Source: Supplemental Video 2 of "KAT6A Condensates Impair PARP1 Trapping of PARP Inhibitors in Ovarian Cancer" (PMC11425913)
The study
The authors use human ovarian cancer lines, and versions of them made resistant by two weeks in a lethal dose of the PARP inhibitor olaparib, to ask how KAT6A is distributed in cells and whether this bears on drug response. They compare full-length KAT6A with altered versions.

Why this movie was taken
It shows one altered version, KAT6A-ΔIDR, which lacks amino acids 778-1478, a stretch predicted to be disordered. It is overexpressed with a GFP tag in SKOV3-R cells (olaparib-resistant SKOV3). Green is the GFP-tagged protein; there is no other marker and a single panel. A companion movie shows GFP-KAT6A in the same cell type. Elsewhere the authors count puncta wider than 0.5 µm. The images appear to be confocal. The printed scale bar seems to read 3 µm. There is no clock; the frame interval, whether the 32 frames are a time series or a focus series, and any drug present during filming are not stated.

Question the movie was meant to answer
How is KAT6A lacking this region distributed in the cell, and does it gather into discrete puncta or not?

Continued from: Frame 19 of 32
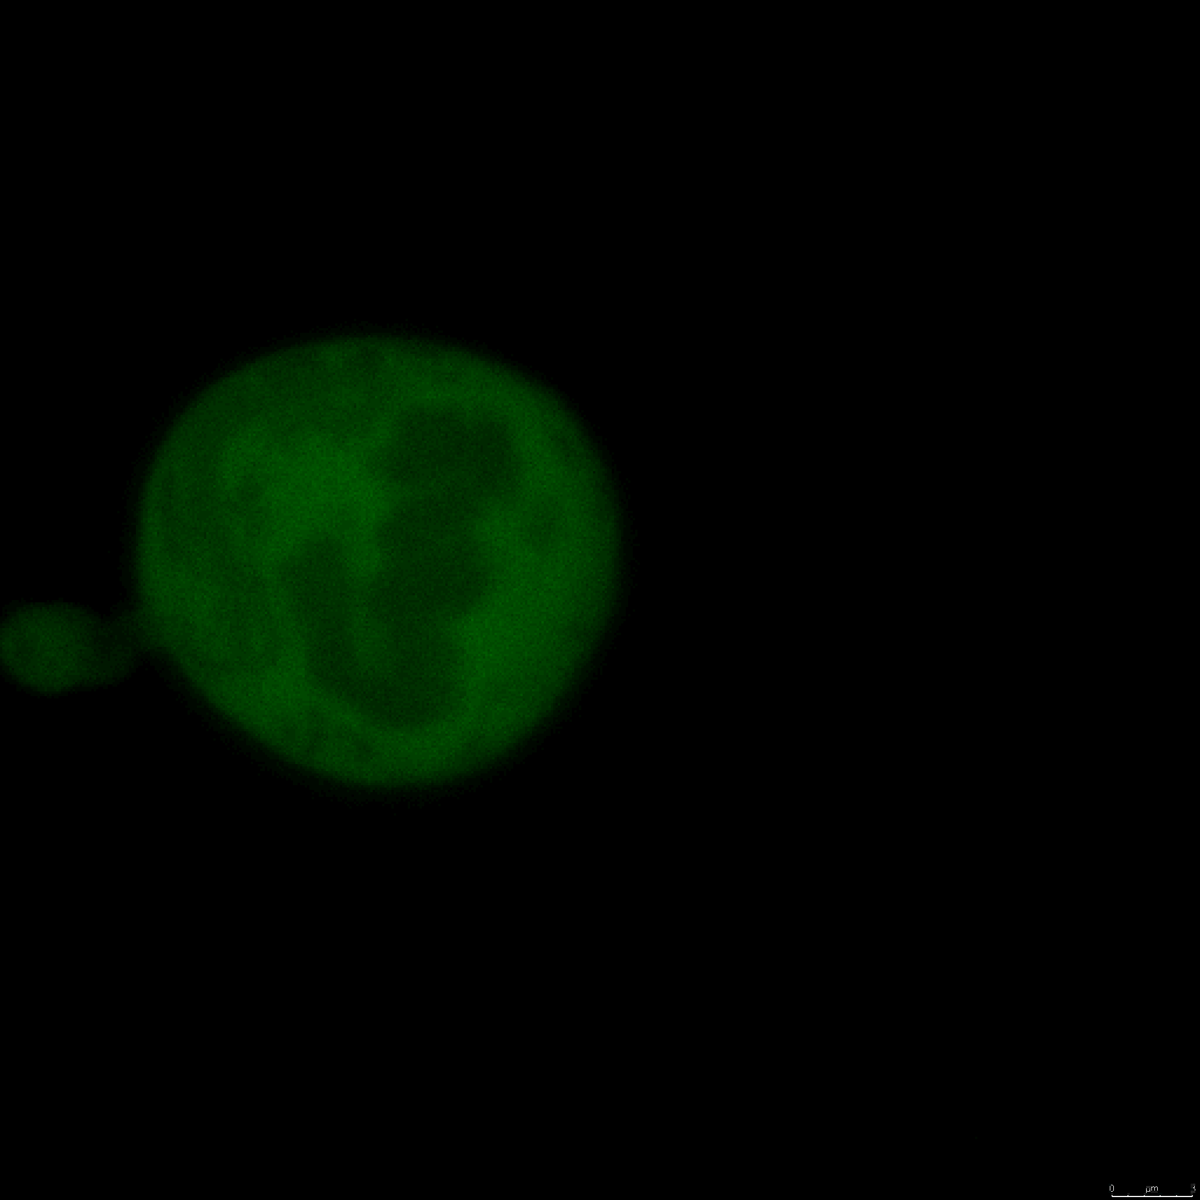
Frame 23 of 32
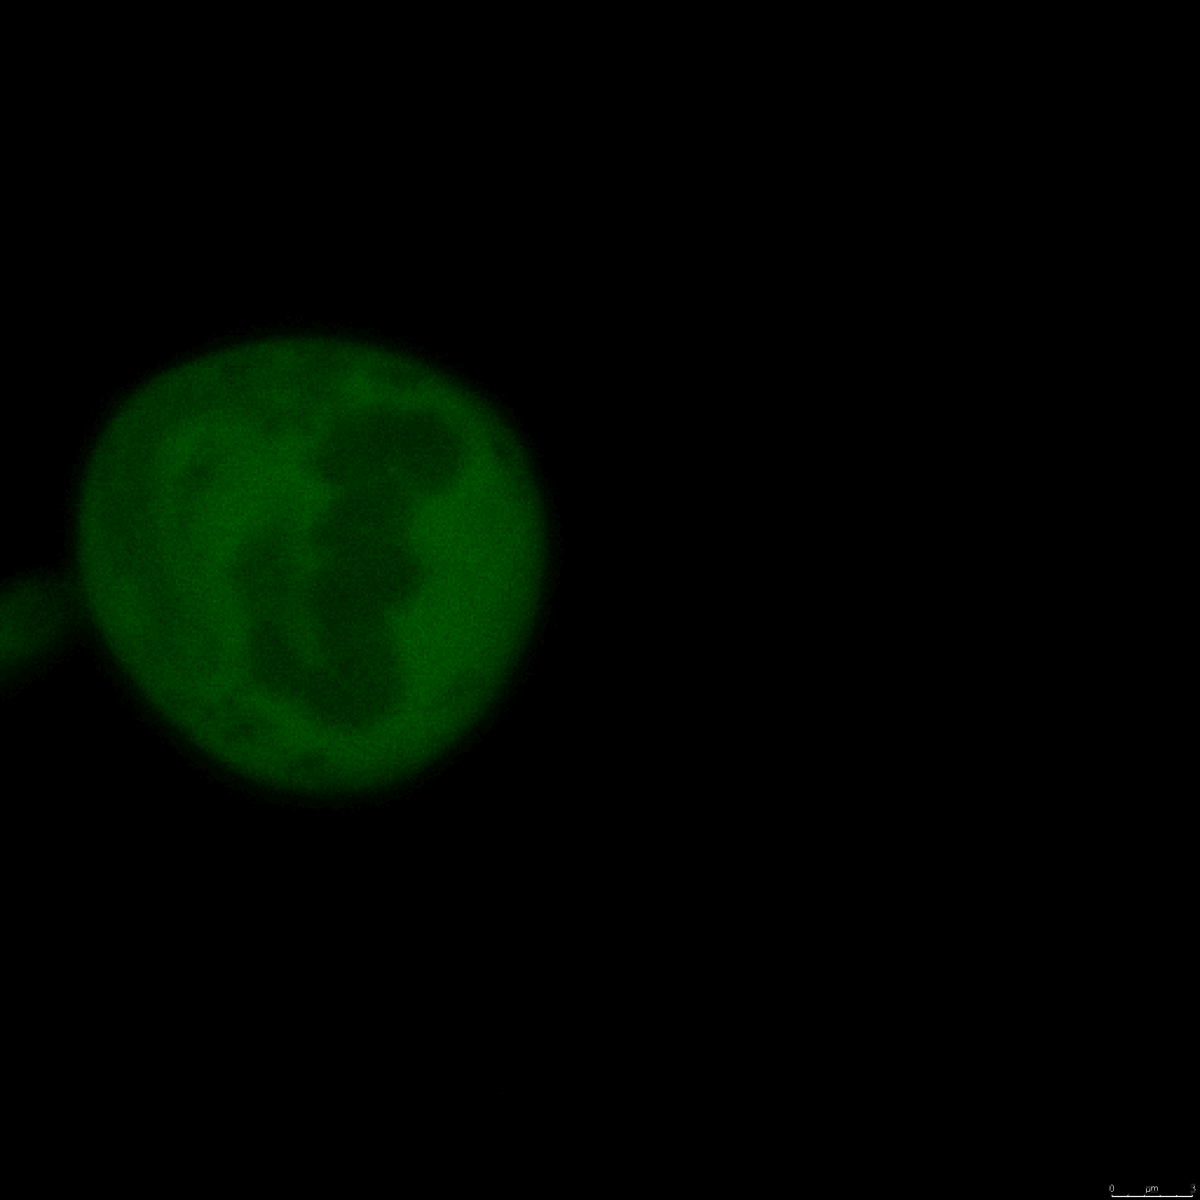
KAT6A-ΔIDR stays dispersed, although one feature in frames 20-21 could be mistaken for a punctum. The two arms of the dim mass close around the cleft and leave a patch about 1 µm wide nearly cut off. The patch is no brighter than the surrounding cytoplasm and rejoins the cleft by frame 22, so it is probably cytoplasm caught between the arms. A condensate should be brighter than the protein pool around it.

By frame 23, slightly brighter signal crosses the shorter arm, partly separating its upper and lower parts, while the long arm keeps its scalloped edge. The long arm now looks like a thick band with rounded projections, as mitotic chromosomes gathered near a plate would when seen side-on. A slight tilt through the plane would explain the change in the short arm, as would chromosomes shifting within it.

The cell drifts almost 2.5 µm toward the bleb in steps, pausing between frames 20 and 21. The bleb remains joined by its neck but is cut off by the field edge, so its shape can no longer be judged. Small dim pockets sharpen near the cell margin, probably organelles excluding the protein.

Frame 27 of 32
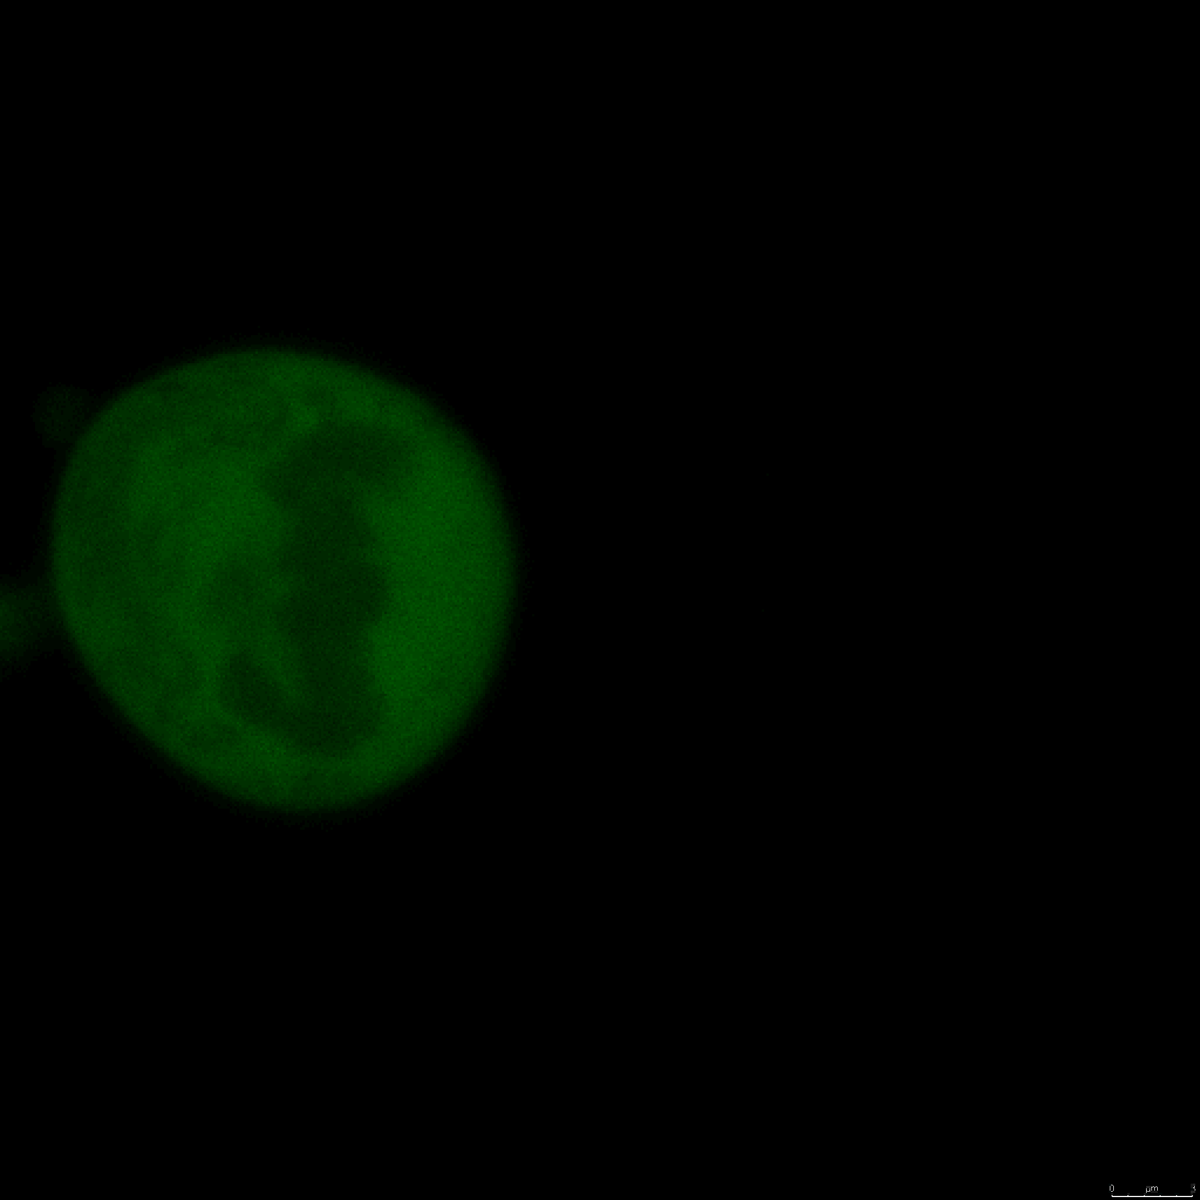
KAT6A-ΔIDR remains dispersed, and the cell shows no sign of beginning to condense it. A slightly brighter patch, about 1 µm wide, lies beside the upper end of the dim mass in frame 27. It is only faintly above its surroundings and a similar one was there in frame 23, so it is more likely cytoplasm between excluding structures than a new condensate.

The mass now looks most like a side-on plate of mitotic chromosomes: a scalloped band across the cell, about 14 µm long, with bright cytoplasm on both faces. Its shorter arm divides further. The upper part fades almost into the cytoplasm by frame 26, then partly returns in frame 27, while the lower part stays as a finger-like lobe. This reversal fits the arm tilting through the plane better than chromosomes leaving it for good. The band does not split into two sets, so there is no sign of anaphase.

The cell moves about 1.2 µm toward the bleb by frame 24, then nearly stops. The bleb dims and returns at the field edge, while a second faint body, about 2 µm wide, appears beside the cell from frame 24 and stays near it. It could be another bleb, partly out of focus, but no connection is visible.

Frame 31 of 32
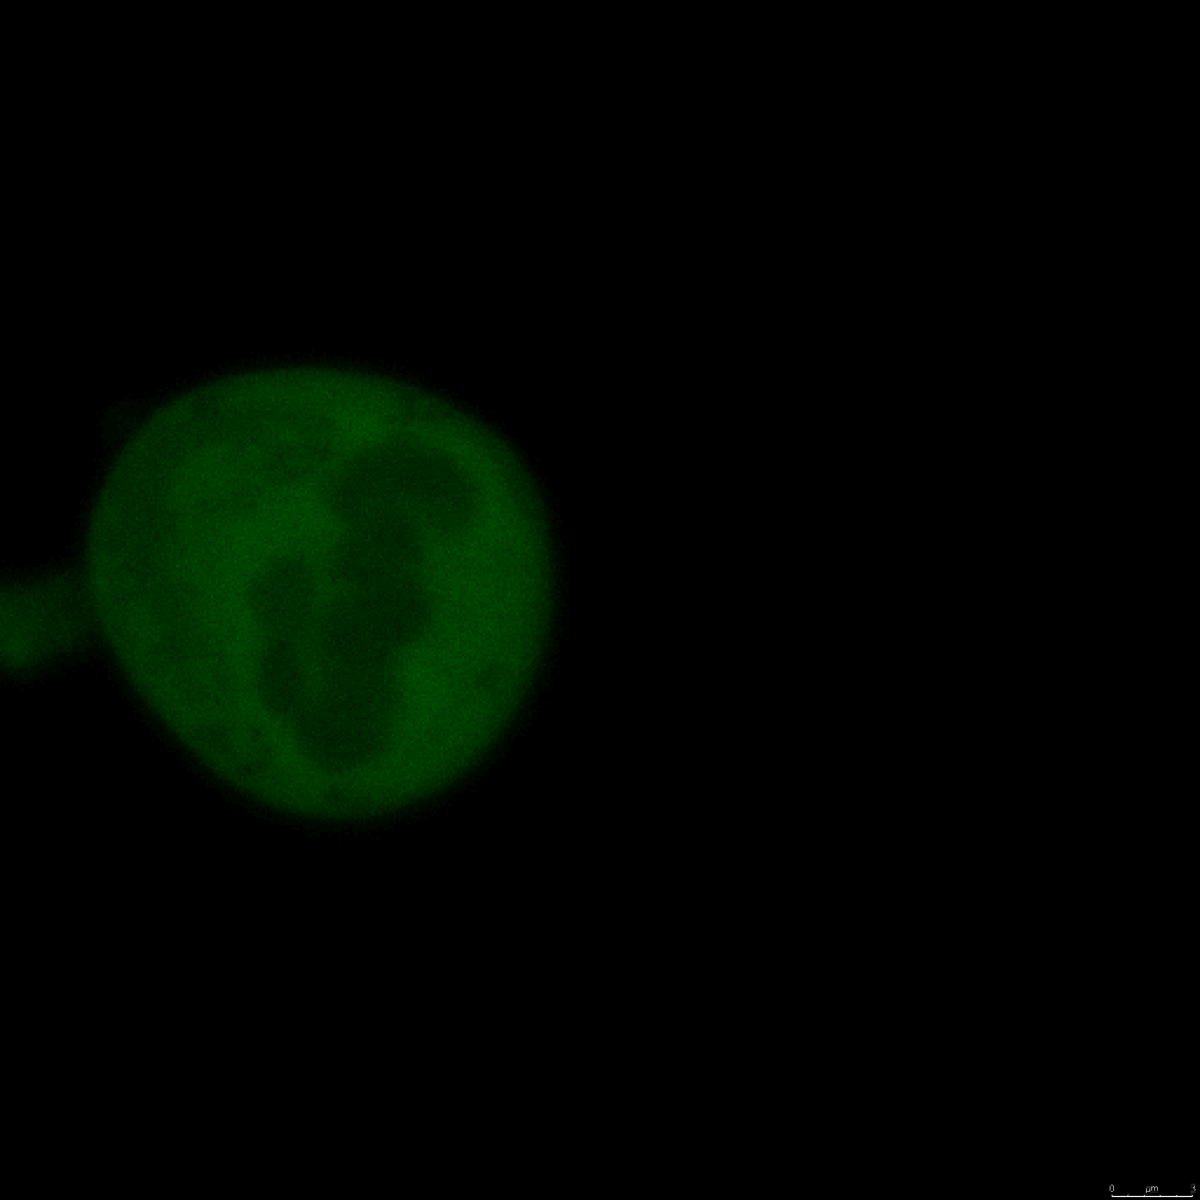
KAT6A-ΔIDR ends this stretch as it began, dissolved in the cytoplasm with no discrete bright punctum. If the dim mass is mitotic chromosomes, there is a second possible reason: the nuclear envelope would be gone, nuclear proteins would mix with the cytoplasm, and many regulators leave condensed chromatin at this stage in other cells (PMC3621617). The protein's absence from the mass would then say little about its nuclear entry. Loss of self-association and an effect of mitosis cannot be separated here.

The shorter arm darkens again by frame 31, and its upper and lower parts rejoin beside the long arm. Its division was therefore not lasting, which favours a bent plate tilting through the plane. The band still shows no separation into two sets. Small dim pockets, up to about 1 µm, sharpen near the margin, probably as organelles come into focus.

The cell hardly moves until frame 30, then shifts about 1.3 µm back, away from the bleb. The bleb, faint in frames 29-30, follows it into view on a dim neck, strengthening the case for a tether. The second small body sharpens in frame 30 and fades, so its attachment remains unknown.

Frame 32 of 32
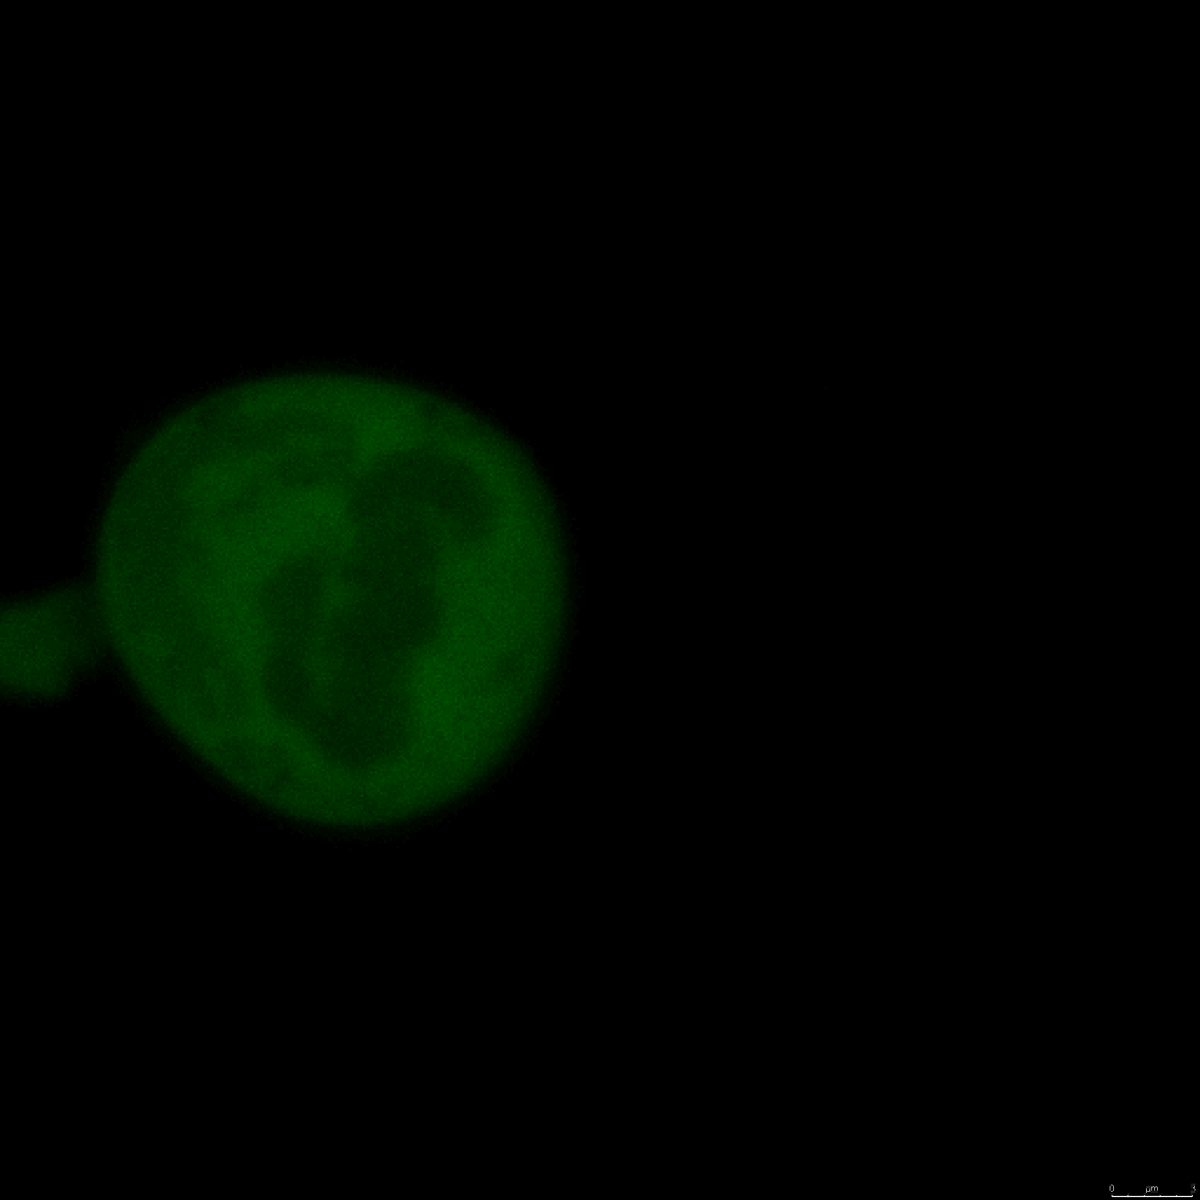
KAT6A-ΔIDR finishes the movie still dispersed, with no discrete bright punctum above 0.5 µm in the cell body or in the part of the bleb that is visible. The cell drifts only about 0.5 µm further from the field edge. The bleb follows and shifts nearly 1 µm along the cell's flank on its dim neck, as a flexible tethered protrusion would. The dim mass moves with the cell and keeps its joined lobes and cleft, while a marginal pocket blurs, probably an organelle leaving focus.

Over the 32 frames, the back-and-forth drift fits a time series better than a simple focus series. In this one cell, the shortened protein is kept out of what are probably mitotic chromosomes and does not visibly condense. That fits a need for residues 778-1478 in clustering, but mitosis can itself dissolve nuclear condensates. The chromosomes never separate while we watch, so we do not see whether puncta return as a nucleus re-forms. Full-length KAT6A at the same cycle stage, with a DNA marker, is needed to decide. The round shape needs no stress to explain it if the cell is dividing.

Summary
KAT6A normally acetylates histones on chromatin. This movie follows a version lacking residues 778-1478 in one rounded SKOV3-R cell; times are frame numbers because there is no clock. From frame 1 to 32, KAT6A-ΔIDR stays spread through the cytoplasm and is depleted, to about half to 60% of the brightest cytoplasm, in a scalloped mass. No discrete bright punctum forms.

The mass is probably condensed chromosomes in prometaphase or metaphase. It has no smooth nuclear rim, and bright, organelle-poor cytoplasm flanks it. In other work the spindle lies in such a membrane-free zone, with membranes packed outside (PMC9066052). The mass changes from about 13 by 8 µm in frame 1 to a U shape by frame 15 and a plate-like band about 14 by 6 µm by frame 27. The shorter arm divides around frames 23-27 and rejoins by frame 31, suggesting a bent plate tilting through focus. No anaphase occurs. The cell drifts toward a tethered bleb until about frame 26, then moves back. Brightness rises about a quarter to a third by frame 17 and falls again, which also suggests changing focus. The back-and-forth drift fits a time series.

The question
KAT6A-ΔIDR is diffuse and does not gather into discrete puncta above 0.5 µm in this cell and plane; frames 1, 8, 19, 27 and 32 show it. Spots 0.7 µm wide and twice as bright as their surroundings would have been seen; spots 1.5 times as bright could be missed half the time.

In the companion movie, full-length KAT6A is confined to two interphase nuclei and forms dozens of puncta, still detectable when dimmed to this cell's level. The contrast is strong but not matched: the cells differ in cycle stage and signal level. Med1 and Med15 foci, for example, largely dissolve in mitosis (PMC8597291). So the movie only partly tests whether the deleted region is needed for clustering.

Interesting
1. Mitosis may explain much of the diffuse pattern. The identity is likely, not proven; a lobed interphase nucleus is the main alternative. Test with H2B-mCherry and a lamin marker, comparing both proteins in interphase and following one cell through division to see whether puncta return.

2. Exclusion from the mass need not mean failed nuclear entry. A predicted localization signal (909-1107) lies in the deleted stretch, but removing it from a MOZ-TIF2 fusion did not keep that protein out of the nucleus (PMC2048977). Test in interphase cells, with an added nuclear localization signal.

3. The bent, U-shaped mass could be incomplete alignment, a tilted ring or a multipolar spindle; cancer cells with unstable chromosome numbers often form multipolar spindles (PMC2719800). Confidence is low. Test with tubulin and centrosome markers and a full focus series.

4. The bleb persists on a neck, swinging rather than visibly retracting. Cortical contraction in a rounded mitotic cell, stress or early death could each produce it. Test with membrane and actin markers, annexin V and myosin inhibition.

